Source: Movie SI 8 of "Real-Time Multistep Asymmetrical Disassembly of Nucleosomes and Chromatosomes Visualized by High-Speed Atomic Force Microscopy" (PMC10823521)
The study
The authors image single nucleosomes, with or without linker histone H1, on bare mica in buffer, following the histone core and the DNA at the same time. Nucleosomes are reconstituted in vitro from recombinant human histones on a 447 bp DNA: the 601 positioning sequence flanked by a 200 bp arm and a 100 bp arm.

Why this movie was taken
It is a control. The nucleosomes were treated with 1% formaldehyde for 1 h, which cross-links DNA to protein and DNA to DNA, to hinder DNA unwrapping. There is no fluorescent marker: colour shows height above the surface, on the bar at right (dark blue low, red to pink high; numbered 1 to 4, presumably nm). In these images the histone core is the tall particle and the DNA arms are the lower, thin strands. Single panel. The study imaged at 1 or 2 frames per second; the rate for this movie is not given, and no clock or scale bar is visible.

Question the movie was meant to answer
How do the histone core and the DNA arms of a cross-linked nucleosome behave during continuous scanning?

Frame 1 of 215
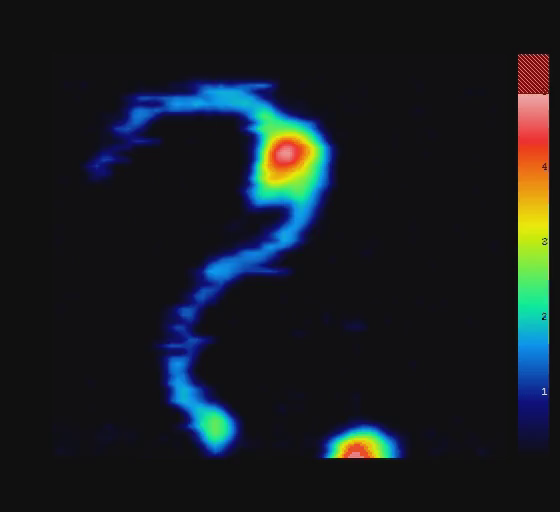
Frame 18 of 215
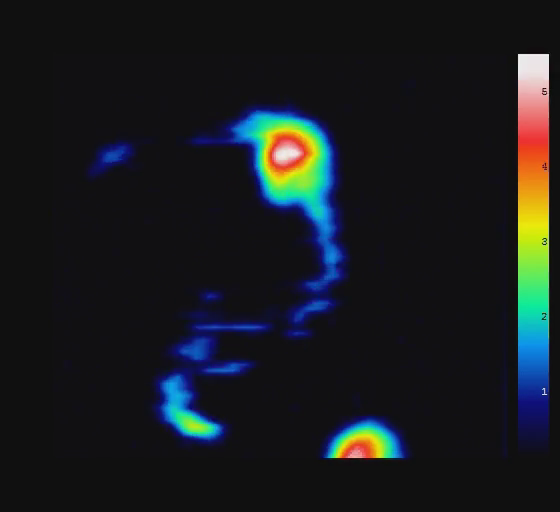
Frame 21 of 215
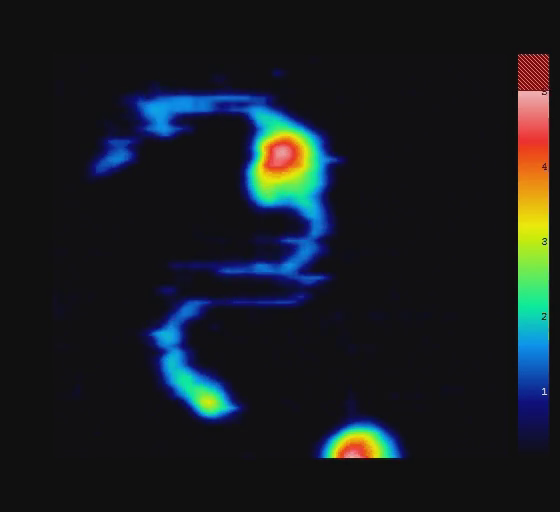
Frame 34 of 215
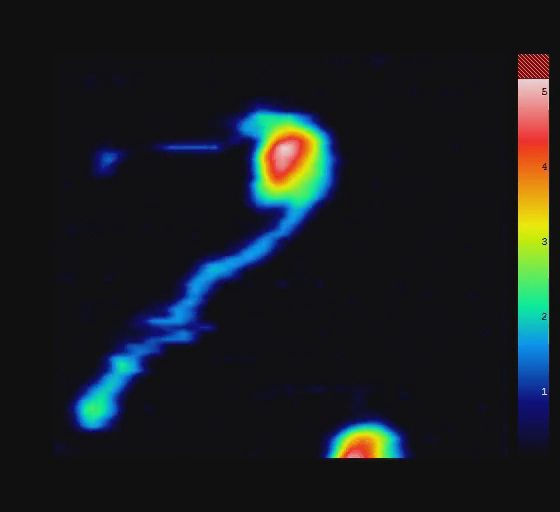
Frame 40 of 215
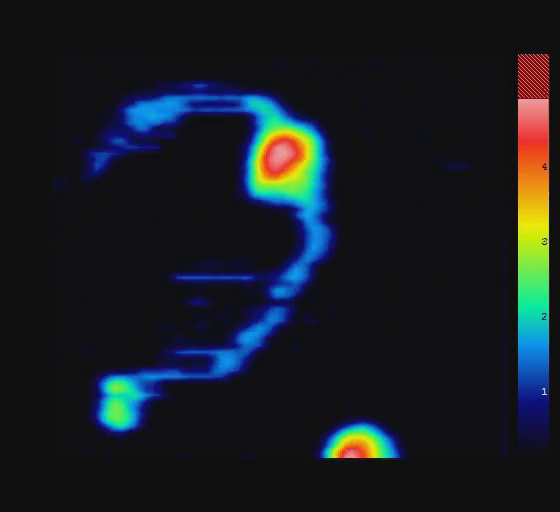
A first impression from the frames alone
The thick end may be a fixed-length folded-back duplex, which would also explain the odd arm-length ratio. Seen: only the long arm ends in a thickening (about 2-3 nm high against about 1.5 nm for its thin parts). It travels with the arm through every release. It has two reversible forms: a compact knob (frames 1, 52, 147, 153, 174, 190) and a lower, straight rod of about one fifth of the visible arm (80, 196, 202, 215). In 208 the end is hardly taller than ordinary duplex. Inference: if one fifth of the visible arm is doubled DNA, 200 bp would show as about 167 bp. A 100 bp short arm would then trace about 0.6 of it, which is the ratio measured, with no unwrapping needed. A sharp fold in duplex is costly, so it would need a melted hinge or a formaldehyde DNA-DNA link. A cross-linked H2A-H2B dimer, other protein, or a frayed single-stranded end are rivals. A compact protein should not stretch and thin so readily. The match relies on rough traces, so it is suggestive only.

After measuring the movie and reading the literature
A thick DNA end of undecided make-up
In the one formaldehyde-treated nucleosome filmed, the end of the long DNA arm is thick and varies between a knob and a rod; bound protein, folded-back DNA or loose curling could each explain part of it, and the odd arm-length ratio needs no fold because the paper measured a similar ratio without cross-linking.

What cannot be tested comes first: there is one formaldehyde-treated molecule, no protease step and no DNA-only control, so the composition of the thick end is unknown.

The thick end itself is real. In 146 of 215 accepted frames its peak is 2.35 nm against 1.48 nm mid-arm, with twice the cross-section and a weaker shoulder to 80-100 px. The short-arm end is thin in 5 of 5 traces. Shape runs from a knob (42 of 146 frames, 2.75 nm) to a rod (72 of 146, 2.18 nm) through intermediates. In frame 208, half a second after a 2.8 nm knob, the tip is almost ordinary duplex.

The arm-ratio argument for a fold is weak. I measure about 0.58; the paper's table gives 46 and 70 nm for an un-cross-linked nucleosome. Scaling by the reported core volume makes the arm about 78 nm, already longer than 200 bp. With the short arm as ruler, a fold would fit, so length does not settle it.

If a DNA rod collapsed into the knob, the arm should shorten. It does not: 334.5 px compact, 325 px rod.

Protein has the nearest precedent. The authors mark a dissociated dimer that reaches a DNA end in Fig. SI 3; its height is 2.53 nm (15 frames), and a knob in Movie SI 7 is 2.47 nm (20 frames). H2A.B nucleosomes also show dimer-like particles on DNA near the core. But the reference knobs are nearly round (aspect 1.30 and 1.40), whereas this end has aspect 2.54. That counts against a simple bound dimer and is why protein is only a narrow lead. Height dips below 2.2 nm do not separate them (43 of 173 here, 3 of 15 and 3 of 20 there).

Fig. SI 6A, cross-linked nucleosomes in air, shows about 30 cores and no obvious end knobs. It is a weak negative, but suggests this end is not typical of the treatment.

Estimates (inference): protein 35%, curling, adhesion or scan effects 30%, folded duplex 20%, other 15%. The source pictures the thick end in Fig. SI 8A without comment. Its conclusion is untouched, since core volume is nearly constant. Three searches found no match. Protease, and 447 bp DNA alone with and without formaldehyde, would decide.

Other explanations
1. Local curling, changing adhesion, polyamine clustering or scan smear, about 30%. For: continuous shapes, rods often lie along the fast scan axis, 207-to-208 change in one frame, slow covariation with core height; DMS short-arm outer maximum against long-arm height ratio 1.11 (5-95%: 0.98-1.42, biased upward as a maximum). Against: stays with one end through the movie, never the short-arm end (0 of 5 traces); mid-arm height does not track tip height (rho -0.03).
2. Folded-back duplex (the reader's idea), about 20%. For: elongated, 1.5-2 times duplex cross-section over about 85 px; Methods say formaldehyde links DNA to DNA. With the short arm as a 100 bp ruler (190 px), the long arm reads about 173 bp, and 218 bp with 85 px counted twice (inference). Against: two parallel strands never reproducibly resolved (forked or wavy shapes in 114, 137, 200-201 are isolated); a rod collapsing to a knob should shorten the arm, it does not; 208 almost lacks it. By core volume (0.236 nm/px, from 950 nm³) or the Fig. SI 8 bar if 20 nm (length not printed), the visible arm is 78-89 nm, against 68 nm for 200 bp, needing no fold; but the short arm is also too long (45-51 against 34 nm), so length is not decisive.
3. Frayed or single-stranded end, other contaminant, about 15%; no direct evidence.

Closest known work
PMC10823521 (source, opened): dissociated histone dimers as knobs on DNA, one at an arm end (Fig. SI 3). Same: height and approximate volume. Differs: there the knob is compact and the core has lost a dimer; here the core is intact and the end is elongated (aspect 2.54 against 1.30).
PMC7881002 (opened, passages): HS-AFM of H2A.B nucleosomes; 49.4% show small particles, probably dimers, detached from the core and bound to DNA near the entry/exit, against 5.3% for canonical H2A. Same: small histone-like particles on DNA. Differs: not at the free end of a long arm, no rod form, not the formaldehyde control.
What is left as new: an elongated, shape-changing thick end on a formaldehyde-treated nucleosome, in one molecule, cause unknown. Three searches found no report of folded-back or thickened ends on cross-linked nucleosomal DNA; the search was shallow.

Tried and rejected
- First tracer jumped to the short arm or neighbour particle; replaced.
- Colour rescaling: bar ticks fixed, hatching marks unused heights, confirmed by the caption. No identical successive frames in the main movie.
- Global imaging force as sole cause: rejected within epochs, not across the movie.
- My earlier claim that reference knobs never fall below 2.2 nm was wrong: 3 of 15 and 3 of 20 do.
- Volume as a discriminator: fails, since a dimer and 85 px of second duplex predict similar excess (up to about 2800 nm·px² against 2274 measured).
- Arm ratio as evidence for a fold: not diagnostic, a similar ratio occurs without cross-linking.
- SI 3 duplicate frames removed before counting; SI 7 knob windows were automatic and the last frames may miss it.

